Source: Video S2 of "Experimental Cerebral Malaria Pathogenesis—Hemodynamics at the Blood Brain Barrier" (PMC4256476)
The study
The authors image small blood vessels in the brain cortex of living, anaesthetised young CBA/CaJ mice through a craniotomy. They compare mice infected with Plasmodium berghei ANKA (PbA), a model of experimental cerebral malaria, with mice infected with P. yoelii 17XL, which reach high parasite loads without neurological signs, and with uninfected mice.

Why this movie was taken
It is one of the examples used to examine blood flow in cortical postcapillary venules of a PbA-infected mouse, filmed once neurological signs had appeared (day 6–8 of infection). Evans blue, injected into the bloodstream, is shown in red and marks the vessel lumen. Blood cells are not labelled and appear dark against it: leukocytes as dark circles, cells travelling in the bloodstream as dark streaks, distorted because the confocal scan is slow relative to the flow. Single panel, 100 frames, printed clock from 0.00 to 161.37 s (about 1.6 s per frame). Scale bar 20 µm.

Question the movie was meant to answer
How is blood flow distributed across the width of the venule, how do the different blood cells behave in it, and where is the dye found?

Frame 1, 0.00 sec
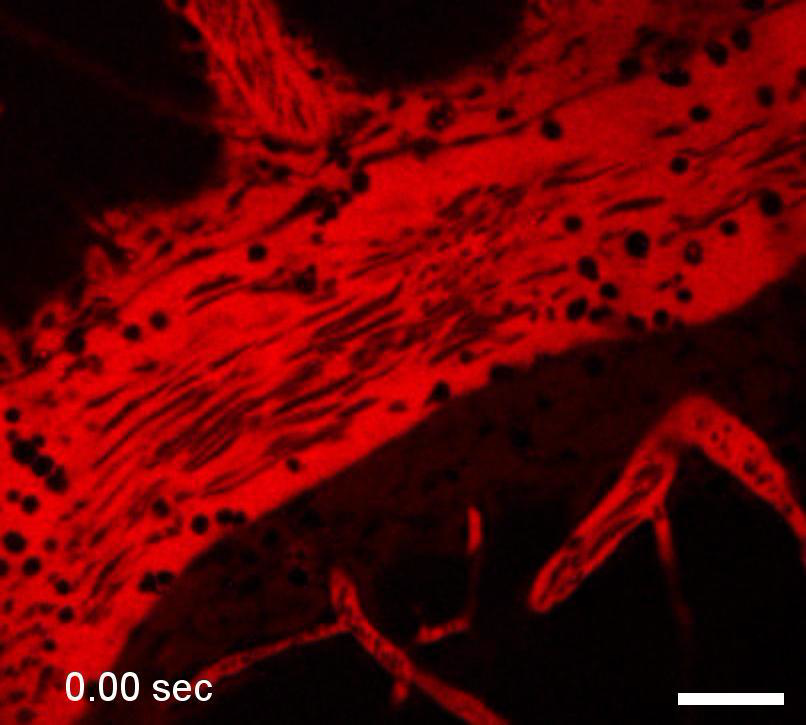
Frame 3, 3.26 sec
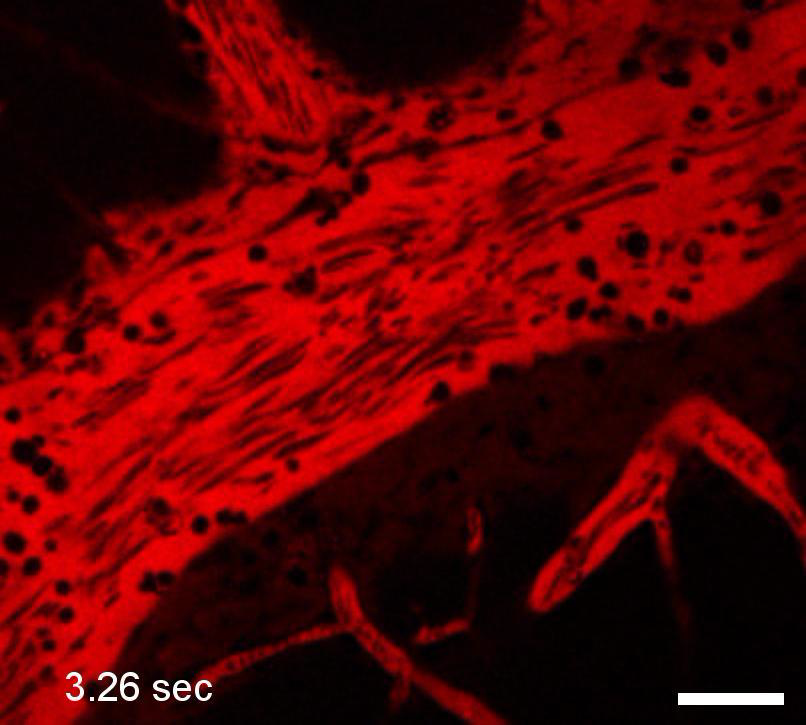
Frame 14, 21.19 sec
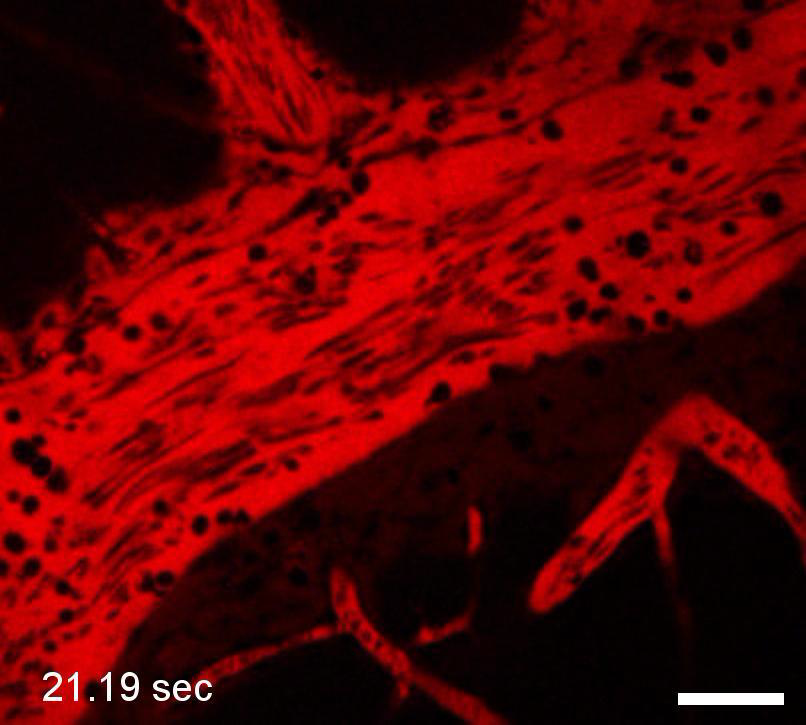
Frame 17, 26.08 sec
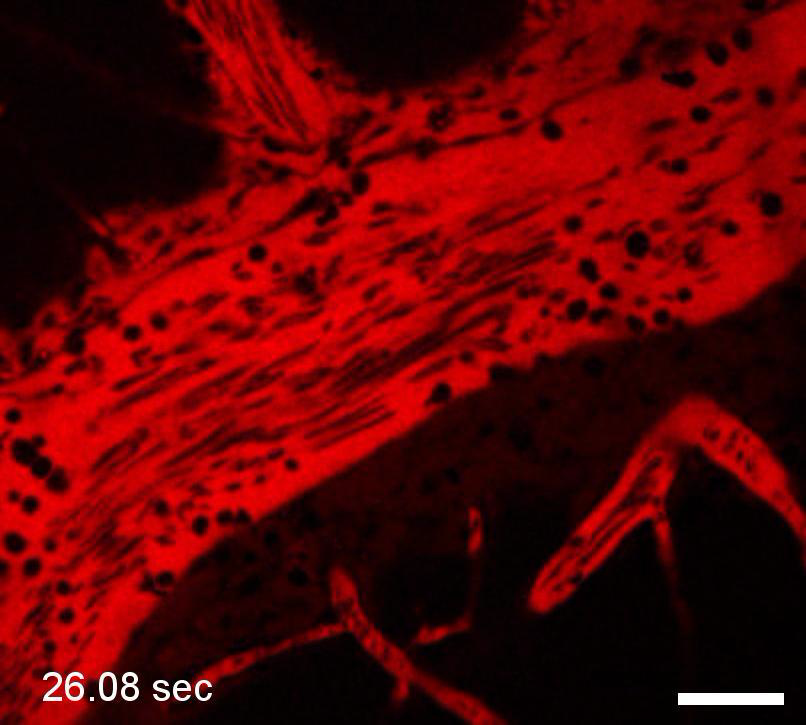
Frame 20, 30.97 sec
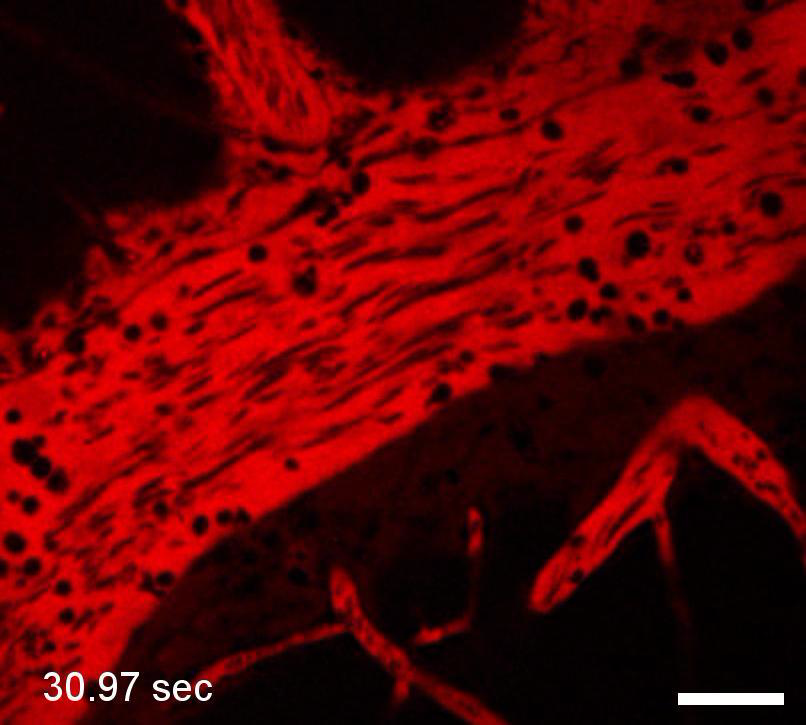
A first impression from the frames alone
Fragmented profiles keep appearing at one fixed place before they fill the core, possibly marking the venule's fastest zone. Seen: patches of tiny, kinked profiles appear intermittently in this part of the core (for example frames 1, 3, 23, 35 and 40), then grow from here toward the lower end by frames 43–48. Inference: the patch edge may be a contour where cell speed along the slow scan axis passes the scan speed. It would appear first where blood is fastest, perhaps where the cluster leaves a narrower path, and expand as flow rises. If so, the scan artefact itself maps relative velocity across the venule, which the notes treated as unobtainable.

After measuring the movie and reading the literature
Broken-looking cells mark faster flow in a venule
At one place in a brain venule of a malaria-infected mouse, passing red cells intermittently look broken up before the whole core does, most likely because blood there outruns the slowly sweeping scanner, with a flow pulse as a possible reason for the flicker.

Speed could not be measured independently here, and rotating the scan, the test that would settle the matter, is impossible on this file.

The first reader saw small, broken-up cell profiles recurring at one place in the core of an inflamed brain venule and then spreading. That is real. An index comparing detail along and across the flow exceeds 0.5 in 11 of the first 34 frames near (470,250), in 0 of 34 at four other core zones and 2 of 34 at a fifth. The field does not drift. The patch wanders over roughly 100 pixels. It and its neighbour change first, at frame 44; other zones follow by frame 52, not in order toward the lower end.

What does the broken look mean? In late frames profiles are squeezed sideways and stand near-vertical in vessels of different directions, less so at the slower margins. In other movies 11 of 14 vessel zones look the same, 8 of them informative, with one clear exception. A moving-cell model with a horizontal slow scan fits about eight times better than a vertical one, and simulated flow along that axis yields streaks, mixed bands and fragments. So fragments most likely mean cells outrunning the scan, as the reader suspected. The exact rule needs correcting: at matched speed cells look longest. Profile counts rise less than the model predicts, so speed ratios are not quantitative.

The flicker is less certain. The patch reverses on every frame from 18 to 34, and this survives correction for segment and zone (p=0.018), but only in 1 of 6 zones and 0 of 14 zones elsewhere. Over all 34 frames the spectrum is not significant (p=0.43) and phase-lock fails (p=0.25). A tilt pattern of about 315 pixels advancing 0.45 cycle per frame in frames 1-34 supports a flow pulse. A rate of 1.5-2 Hz and a breathing origin are inferences.

Why this place is favoured is untested. Narrowing by the leukocyte cluster is not supported, since the zone beside it is less fragmented. Focal depth or branch inflow remain possible.

The paper states that slow scanning distorts the cells, and its flow section reports only the cell-free margin and perfused width. Reading speed from such shapes in single frames is published as RVDM, with the same equation in line-scan theory. What remains is a single example of uneven speed within one venule, with a possible pulse. Filming with the scan rotated, at known line time and with a breathing trace, would decide.

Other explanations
1. Steady fast zone with chance flicker (the reader's reading without a pulse): about 30%. For: only 1 of 6 zones alternates and the full-series spectrum is p=0.43. Against: corrected alternation p=0.018; antiphase at (280,380) r=-0.52 and (620,190) r=-0.37 in frames 18-34, as a pulse of that period would give, though these correlations were not tested.
2. Pulse alone, with the place set by scan phase: about 10%. For: odd-frame locking in 18-34. Against: phase slips before frame 18, yet the place stays favoured, 11 of 34 against 0-2 of 34 elsewhere.
3. Cluster narrows the path and speeds the blood: disfavoured. The zone beside the cluster is less fragmented, p=0.004. Depth of the focal plane in a tilted vessel, or inflow from the branch, could make the hot spot; both untested.
4. Patch edge is exactly where speed equals scan speed: not supported. There cells look longest, not shortest. Fragments need about twice scan speed, or flow against the scan.
5. Real break-up of red cell clumps: under 10%. Late shapes follow image axes in most zones rather than the vessel. Not tested directly.
6. Drift or intensity change: excluded.

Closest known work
PMC6048163 (opened in passages): RVDM. In slow raster frames red cell images elongate or shrink with scan speed, flow speed and angle, giving speed for vessels from one frame; it notes endless images at matched speed and very small ones for very fast flow. Same principle. Left as new: an uneven map inside one venule, and possible pulse flicker within and between frames.
PMC6610068 (opened in passages): line-scan theory, apparent size = real size x Vscan/(Vscan - VRBC). Same equation on the fast axis.
PMC10944460 (abstract opening seen in search only): reduced flow in large draining veins in ECM; no scan analysis seen.
PMC4256476 (source, opened): states the distortion only.

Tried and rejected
Line-noise test of the fast axis: uninformative. Tracking cells between frames: no usable peak. Cross-vessel synchrony: tilt r=0.19 main-small (null sd 0.046) and 0.34 in magnitude main-tributary (null sd 0.108, direction of sign not predicted), Q index 0.04 or less in size; not relied on. Periodicity in 35-50, 61-100, small vessels, tributary: not significant. Phase-lock over 1-34: p=0.25. Spectrum at patch over 1-34: p=0.43. Alternation in the other five core zones: not significant after correction. Vertical coherence is clear only in 35-50 and weak in 1-34, absent in 61-100. No absolute speed is given.

